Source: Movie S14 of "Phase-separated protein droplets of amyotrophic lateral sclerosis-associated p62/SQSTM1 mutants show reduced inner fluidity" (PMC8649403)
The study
P62 is an autophagy adaptor that gathers with ubiquitinated proteins into micrometre-sized bodies in the cytoplasm, which the paper calls droplets. The authors express wild-type p62 or mutants linked to amyotrophic lateral sclerosis and related diseases in cultured human cells, and compare partner binding, stress signalling, autophagic turnover and the properties of these bodies.

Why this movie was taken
It is one of a series of photobleaching (FRAP) movies, one for wild type and one for each mutant; by its place in the list, this one is the L341V mutant, a change in the LC3-interacting region. Huh-1 cells were transfected with GFP-p62 for 24 h. The grey signal is GFP-p62. The central portion of a single p62-positive body (1.6 to 1.9 µm across according to the methods) was bleached with a 488 nm laser and recovery was recorded. Single panel; the printed clock runs from 0 to 20 min; scale bar 1 µm. Whether the first frame is before or after the bleach is not stated.

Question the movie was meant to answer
Does GFP-p62 L341V fluorescence in the bleached region change over time, and if so how fast and how far?

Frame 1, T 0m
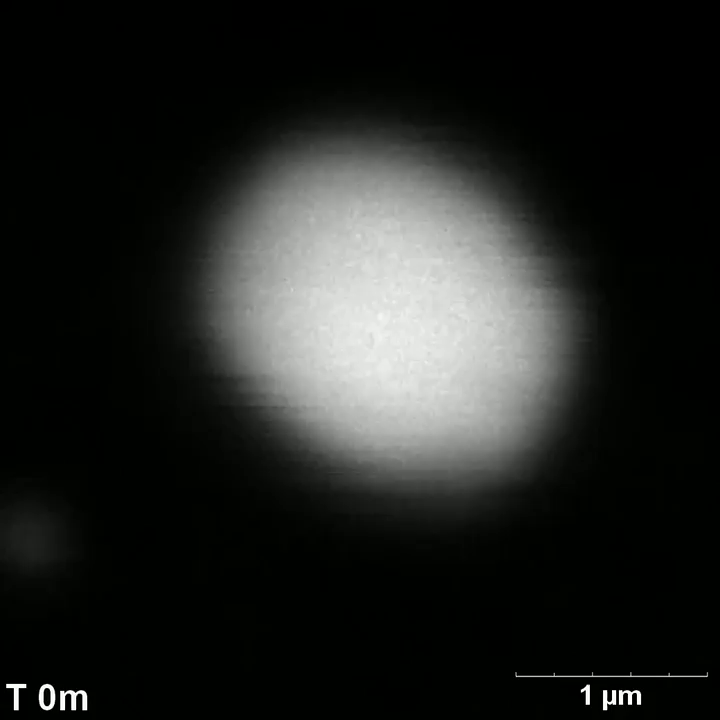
GFP-p62 L341V has condensed here into a single cytoplasmic body, roughly 2 µm across, in a Huh-1 cell. In earlier work, p62 polymerises into filaments through its PB1 domain, and its UBA domain binds ubiquitin chains. Polyvalent crosslinking between the two gathers p62 and ubiquitinated cargo into such bodies. The LC3-interacting region then links them to LC3 on the forming autophagosome, which carries them to lysosomes. L341V alters that region, while PB1 and UBA are untouched in sequence, so the mutant would be expected to still condense, and this body shows that it can.

The signal is brightest in the centre and fades smoothly to the rim, with no dark hole, so the frame most likely precedes the bleach. p62 fills the interior rather than forming a shell. The surrounding cytoplasm looks almost black, so p62 is far more concentrated inside than out, although a dim dilute pool could fall below this display range. A much fainter spot nearby is probably a smaller body or one out of focus. The rounded, slightly oval outline fits a liquid-like droplet, but a gel can also be round. Bleaching the centre will test whether p62 molecules exchange within the body or with the cytoplasm, or are held in place.

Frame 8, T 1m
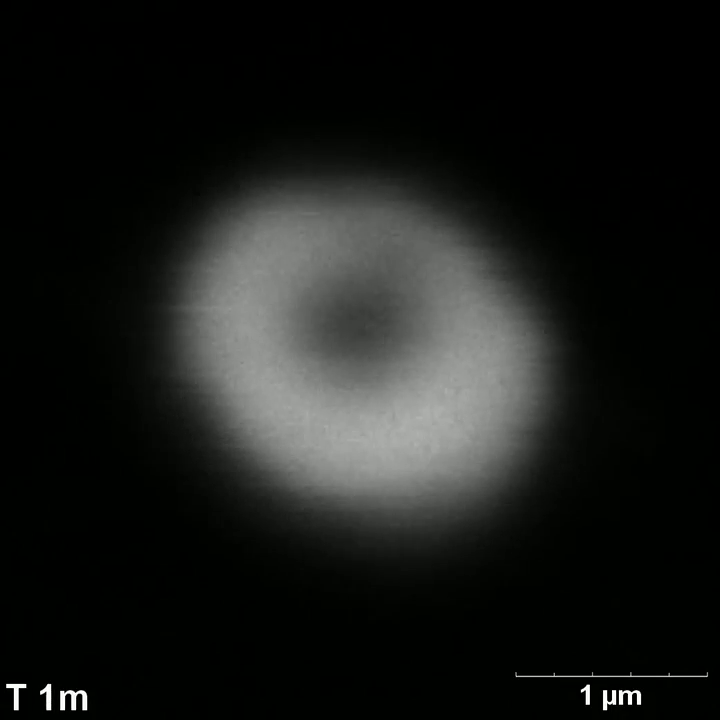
GFP-p62 L341V molecules are mixing within the body, but slowly. The bleach came just after the first frame, confirming that frame as pre-bleach, and left the centre at about an eighth of its starting brightness, a hole about 0.6 µm wide. By 1 min the centre has climbed to about a third and the edge of the hole has softened, while the surrounding p62 still forms a clear ring. Unbleached p62 is probably moving in from this ring as PB1 and ubiquitin-UBA contacts break and re-form. Exchange with the cytoplasm may contribute, but the blurring hole edge fits internal movement better.

The body lost about 30% of its total signal at the bleach, the ring dimming along with the centre, probably from stray laser light, so full recovery to the starting brightness is not expected. A hole this small that survives a minute implies far slower motion than free cytosolic protein, so p62 is mobile but strongly crosslinked. The faint neighbour leaves the field within the first minute. It and the body moved different ways along one direction, so they are not simply drifting together; a small focus change could add to the apparent filling.

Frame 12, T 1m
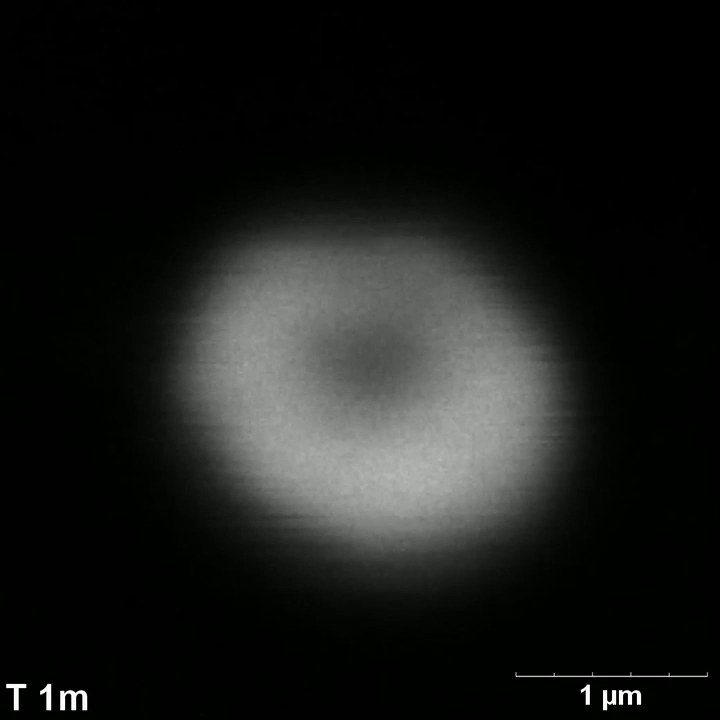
GFP-p62 L341V keeps filling the bleached core, so the molecules are still exchanging places inside the body rather than being locked in a solid. Within the same clock minute the core has brightened a little further and its boundary has become more diffuse, while the surrounding p62 holds about the same brightness. The outer rim does not brighten, so there is no sign of a strong supply from the cytoplasm. Internal mixing should dim the ring slightly, but the core is a small share of the body, so that loss could be too small to see.

A hole of about 0.3 µm radius refilling at this pace suggests diffusion of only about 0.0002 to 0.0003 µm²/s if p62 moves within the plane, many thousands of times slower than a free cytosolic protein. Repeated rebinding through PB1 and ubiquitin contacts would probably cause this. The ring is dimmer on one side, probably because the bleach fell off-centre, leaving less bright p62 there to refill the core. The flattened edge is probably movement during the scan, not deformation.

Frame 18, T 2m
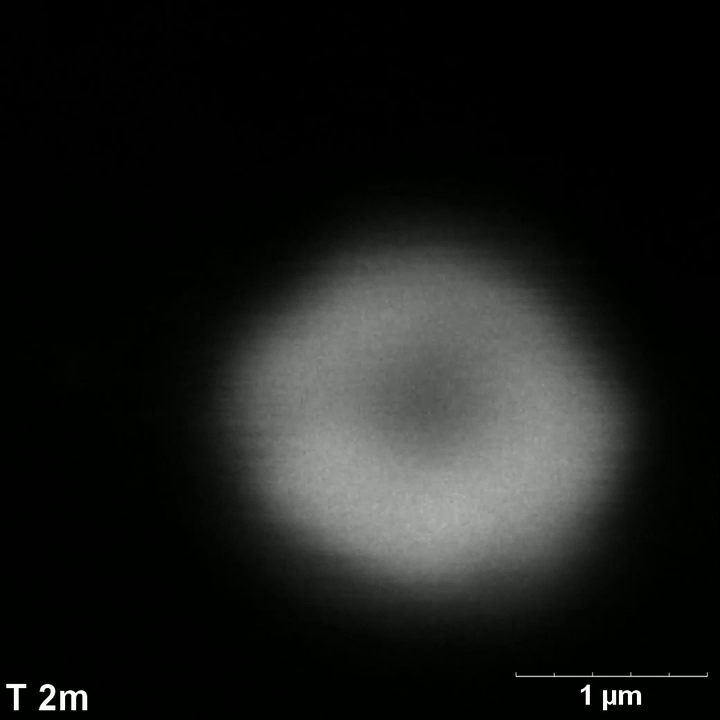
GFP-p62 L341V is still mixing within the body, but the refilling has slowed. Over this last minute the bleached core gains only about 3% of its pre-bleach brightness, against about 17% in the first minute, and it remains a distinct, blurred dip at just over half the brightness of the brightest part of the body. Slowing is expected as the gradient between ring and core flattens and p62 has to come from farther away. A fraction held by long-lived PB1 or ubiquitin contacts would look the same so far; a lasting dip would point to that.

The ring now looks a little dimmer, so contrast falls from both sides, as it should if bright p62 moves inward and bleached p62 moves out. Bleaching during imaging or a focus change could also dim it. One side of the ring is still darker than the opposite side, so p62 has not yet evened out across the whole body. At the diffusion rate estimated earlier, that would take of the order of 20 minutes. The body keeps drifting, and its changing outline is probably movement during the scan.

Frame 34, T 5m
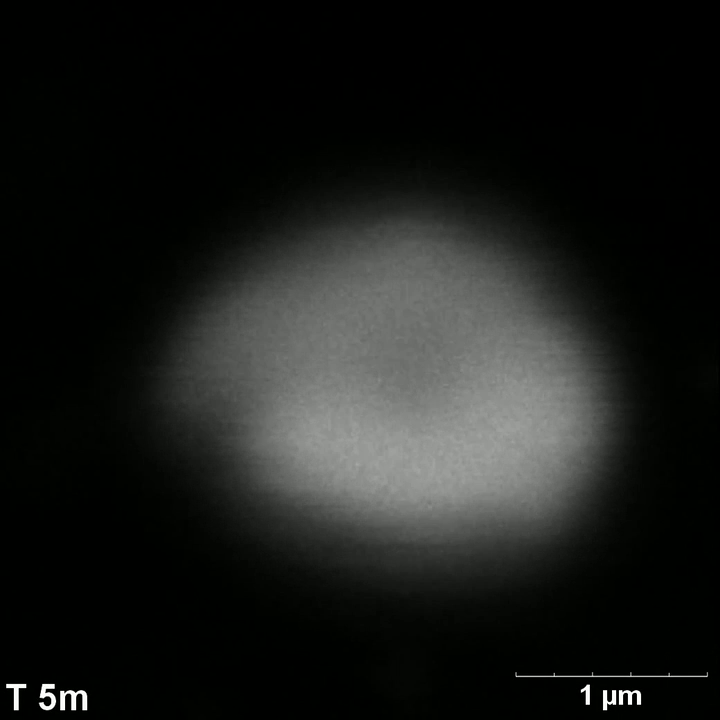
GFP-p62 L341V has refilled much of the bleached core, which is now a broad, shallow dip that merges with the dimmer side of the body. The dip grew steadily shallower from 2 to 4 min and can still be followed at 5 min. There the core has reached about half its pre-bleach brightness and about three-quarters of the brightest part, so a large share of p62 is exchanging places within the body.

The contrast between the two sides did not shrink steadily. The bleached side caught up until about 4 min, then fell back by 5 min to nearly three-quarters of the opposite side, just as the body was drawn out on its dim side with a notch beneath. Mixing only removes differences, so this step back points to a changed focal section or deformation rather than p62 moving away. Levelling the two sides by diffusion should be slow in any case, so the remaining contrast does not yet require an immobile fraction.

The rim shows no uniform brightening, so internal mixing still explains the refilling better than cytoplasmic supply. The drawn-out shape builds up over more than one scan, so drift during a single scan is a weaker explanation than rotation, focus change or real deformation.

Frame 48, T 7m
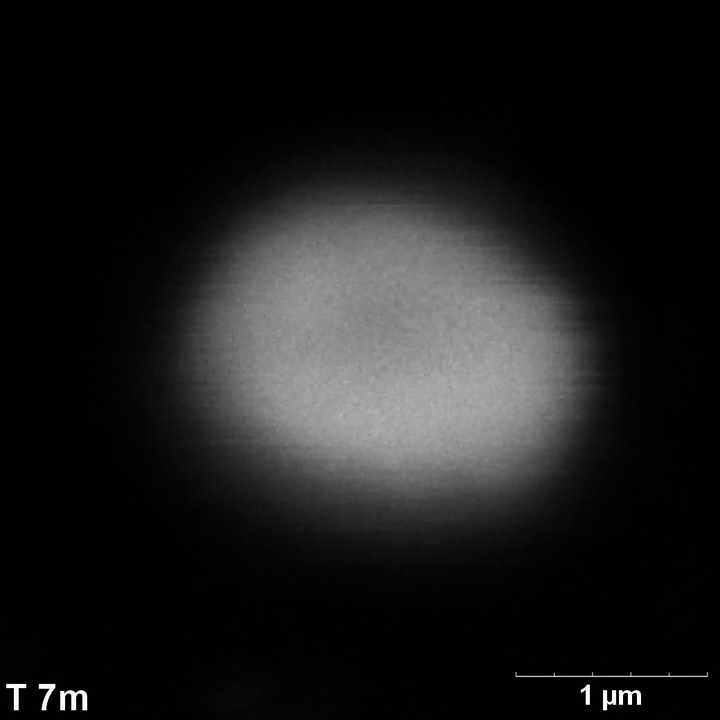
GFP-p62 L341V keeps refilling the core, and the dim side has partly caught up with the rest of the body. The core, at about three-quarters of the brightest part at 5 min, is now at about four-fifths, still visible as a faint, broad dip. The formerly dim side has brightened, yet remains roughly 15% below the opposite side, so p62 has not evened out across the whole body. The continuing gain fits slow mixing and argues against a large immobile fraction, though a smaller one could remain.

Part of this gain is probably not mixing. Mixing within this plane should lower the bright side, but that side also gains slightly. Meanwhile the drawn-out side is taken back in: the body's visible area shrinks by several percent while its total signal stays about constant. Refocusing, or the body turning or becoming more compact in the plane, would concentrate the same signal in this way. The constant total gives no sign of net entry from the cytoplasm over these two minutes.

The drawn-out side and notch have gone, leaving a rounded oval. Because they appeared and went over several scans, this could be rotation, refocusing or a reversible deformation, so it is not evidence of a droplet relaxing.

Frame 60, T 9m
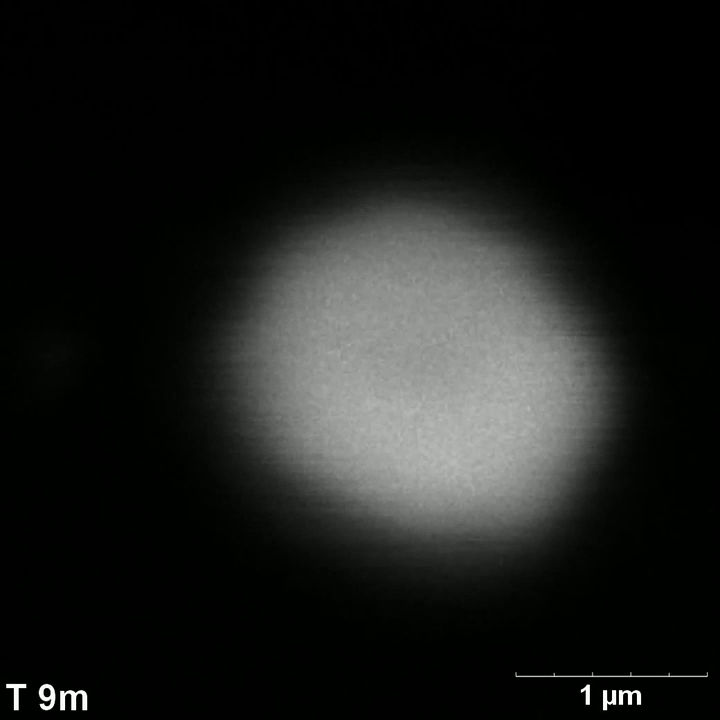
GFP-p62 L341V is still mixing, but the late phase is slow because less gradient is left to drive net exchange. The bleached core could be followed as a faint, broad dip through 8 min, and by 9 min it has almost merged with its surroundings, at about 85% of the brightest part. A shallow slope still crosses the body, the bleached side about 13% dimmer than the opposite side, little changed from two minutes before. Slow diffusion across the whole body would leave such a slope, and a small fraction held by longer-lived PB1 or ubiquitin contacts could contribute to it.

The body is slightly brighter overall, including its already bright side, which mixing within this plane cannot explain; its total signal rises by about 5%. Entry of unbleached p62 from the cytoplasm is possible. However, a faint spot came into view about 1 µm from the body after 8 min as its outline became rounder, so a change in focus is at least as likely. The late brightness gain is therefore weak evidence for cytoplasmic exchange, whereas the fading dip is a safer sign of mobility.

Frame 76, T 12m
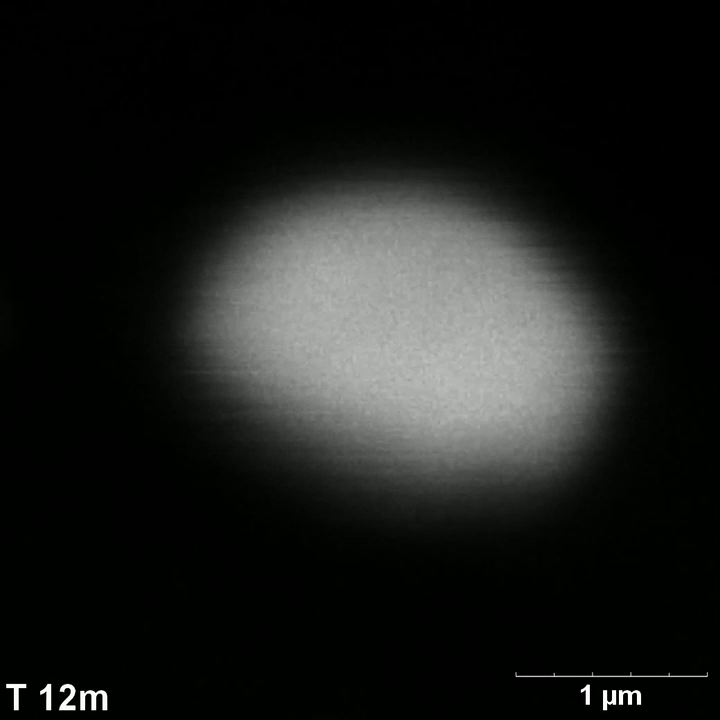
GFP-p62 L341V now looks nearly even across the body. The last dip at the bleached core faded gradually through 10 and 11 min, and by 12 min it cannot be told apart from the p62 around it. Only a weak slope remains, slightly brighter on the side that was bright before. With so little gradient left, exchange can continue without visible change, so this plateau does not mean the molecules have stopped moving. It leaves little room for a large immobile fraction, though a small one, or a lasting loss from the bleach, could remain.

The slope between the two sides hardly changed from 9 to 11 min, then dropped within about a minute from 12% to 3 or 4%. That is too abrupt for the slow mixing seen so far. It came as the outline finished changing from nearly round at 9 min to a tilted oval about 1.4 times as long as wide at 12 min, with the old bright side losing signal as the other side held. A non-spherical body rotating or a focus shift would show a different section, so part of this late evening-out is probably not mixing. Mild deformation by the surroundings could also flatten the outline, which took about two minutes, too long for scan motion alone.

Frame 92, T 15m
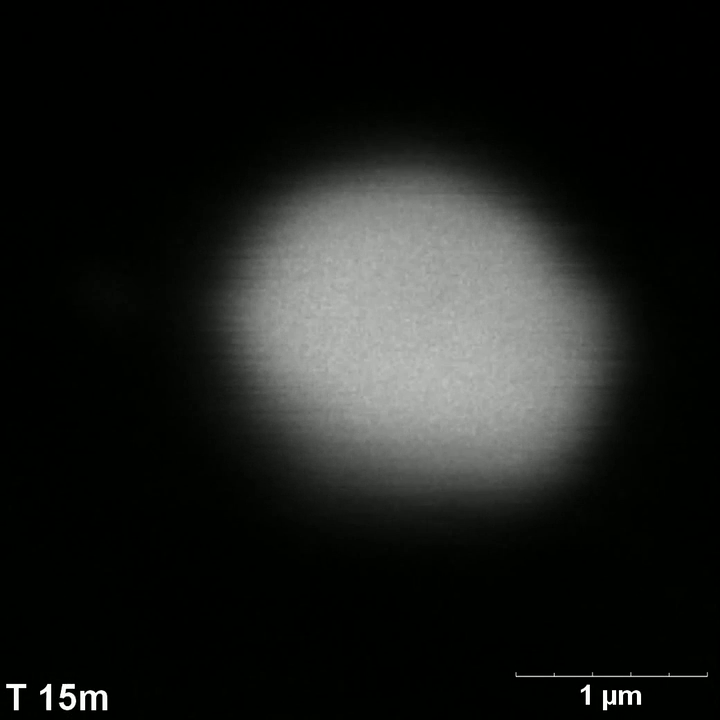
GFP-p62 L341V has reached a near-plateau: no dip returns at the bleached core between 12 and 15 min, and the interior stays about equally bright. The difference between the old dim and bright sides stays within about 3 to 8% without a clear further trend, leaving little contrast by which to see exchange. The absence of a lasting core supports a mostly mobile population. A bleach loss now spread evenly through the body would be invisible here, so a uniform interior does not prove full recovery.

The body returns from a tilted oval to a rounder outline, mostly between 13 and 15 min. Because the outline has now gone from round to oval and back, this is unlikely to be simple one-way relaxation of a liquid droplet. Rotation or a changing focal section is more likely, although reversible squeezing by the cytoplasm remains possible. A faint neighbouring spot closes in from about 1 µm to 0.6 µm from the body by 15 min, so the two are moving relative to each other, but they show no contact or fusion.

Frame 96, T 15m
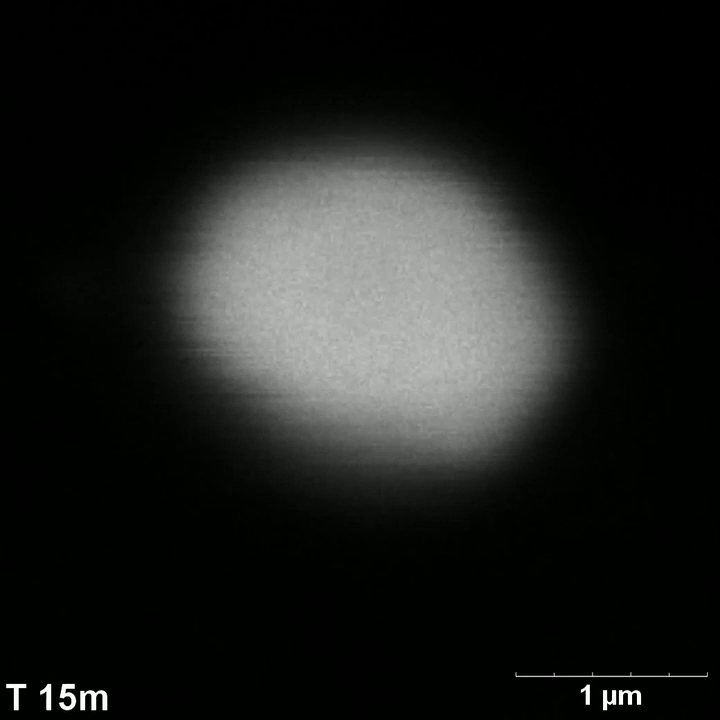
GFP-p62 L341V stays at its near-plateau: over this fraction of a minute the interior keeps the same even brightness, no clear dip reappears at the bleached core, and only a trace of the old slope remains. With bright and bleached molecules already intermixed, continued exchange would leave no visible trace, so this stretch neither adds to nor weakens the case for a mostly mobile population.

The whole body moves steadily by roughly a quarter of a micrometre, keeping its tilted, slightly oval outline. The faint neighbour shifts the same way but less far, so something they share, such as the cytoplasm, the cell or the stage, is probably carrying both rather than a motor pulling on this one body. The gap between them shrinks from about 0.6 to 0.5 µm, continuing the approach of the last minute, so some of their motion is independent. The interior pattern travels with the body, so the drift does not disturb the recovery reading, although any measurement region would have to follow it.

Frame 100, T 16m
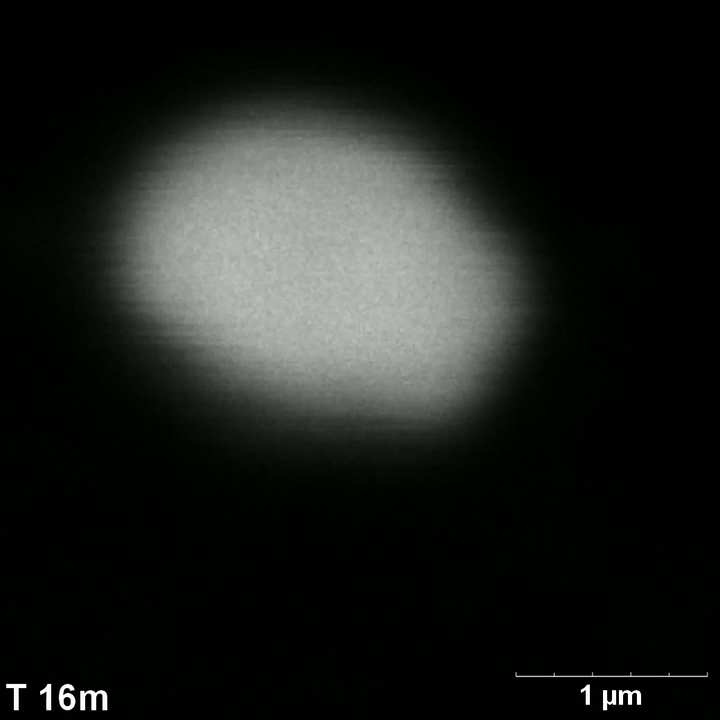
GFP-p62 L341V remains at its near-plateau, with an even interior, no clear dip at the bleached core and no new brightening of note. Ongoing exchange between already mixed molecules would be invisible here, so the recovery reading does not change.

The body does keep travelling, by about another third of a micrometre in the same direction as before. It moves as one unit, keeping its tilted oval outline apart from slight sharpening at one end, which scan motion or a small change in section could explain. In earlier minutes, p62 took several minutes to even out over a similar distance inside the body, so carriage of the whole body is now outpacing internal mixing. The persistent direction argues against random jostling alone and suggests stage drift, cell movement or cytoplasmic flow. The neighbour moves the same way, which fits shared carriage. It also lies slightly nearer than before, so that its dim signal begins to run into the haze around the body's rim, but nothing shows the two fusing.

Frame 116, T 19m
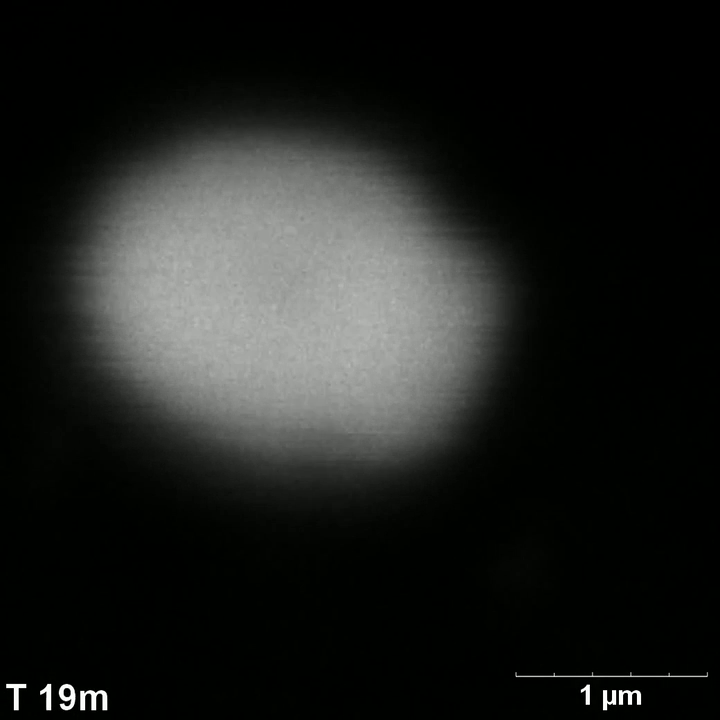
GFP-p62 L341V remains near its plateau, but mixing may be less complete than it looked at 12 min: a very faint, broad dip, about 3% deep, appears between two slightly brighter lobes from about 17 min. It opens toward the bleached side, so it could mark a small, slowly exchanging fraction, but it emerges as the section changes, so leftover contrast coming into view is equally possible. Most of the p62 visible here has still mixed. The interior dims by about 7% while the body's visible area grows by about 10% and its total signal rises slightly. That points to a focus shift or turning rather than imaging bleaching or p62 leaving, both of which would lower the total.

The body's steady travel stops near 17 min and partly reverses, arguing against sustained one-way transport. Its flattened oval becomes fuller again, as in the earlier shape cycle, so rotation or refocusing remains likelier than droplet relaxation. The neighbour is lost in the haze at the body's rim and the edge of the field. A different faint spot shows up on the opposite side. It jumps by tenths of a micrometre between scans and comes from about 1.5 µm to 0.8 µm from the body between 18 and 19 min, if it is one object, so it moves independently of the body and does not touch it.

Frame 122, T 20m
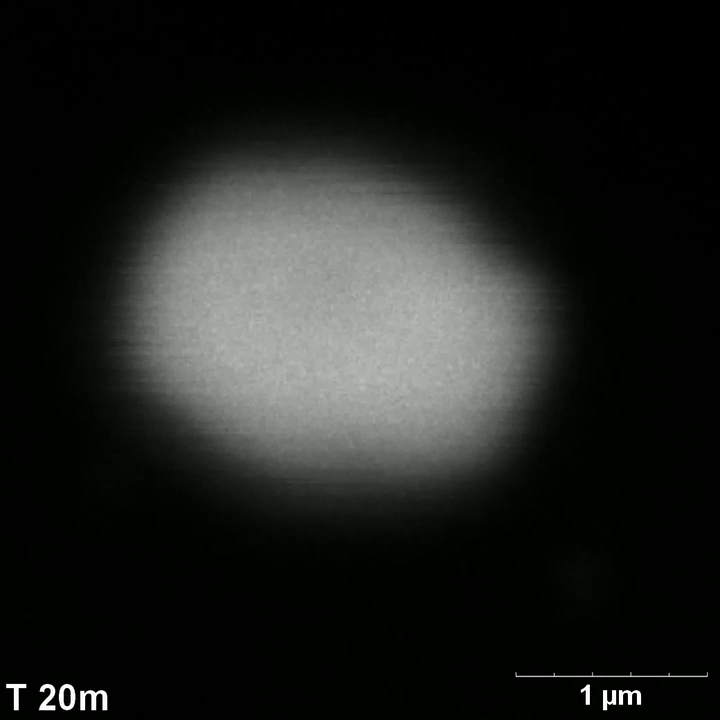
GFP-p62 L341V ends near its plateau, with a very faint, broad dip, about 4 to 5% deep, left just off the body's centre toward the side that was bleached. The dip stays through most of this last interval and travels with the body, so it is probably a real feature rather than image grain. A small, slowly exchanging fraction held by longer-lived PB1 or ubiquitin contacts could leave it, but so could uneven p62 density, a changed focal section, or mixing that is simply unfinished at this slow rate.

The body drifts by about a quarter of a micrometre. The faint spot ends up displaced broadly the same way and at much the same distance, but it swings out by about 0.3 µm and back in between, so it shares some carriage by the stage, cell or cytoplasm and also jostles on its own.

Over 20 min, most visible p62 L341V refilled the bleached core, fastest in the first minutes, reaching about 73% of its starting brightness. This body therefore behaves as a slow, viscous condensate or weak gel rather than a solid; p62 bodies in Huh-1 cells have been called gels for their slow recovery in earlier work (PMC7782522). The loss at the bleach accounts for part of the shortfall, and any effect of L341V needs comparison with wild type.

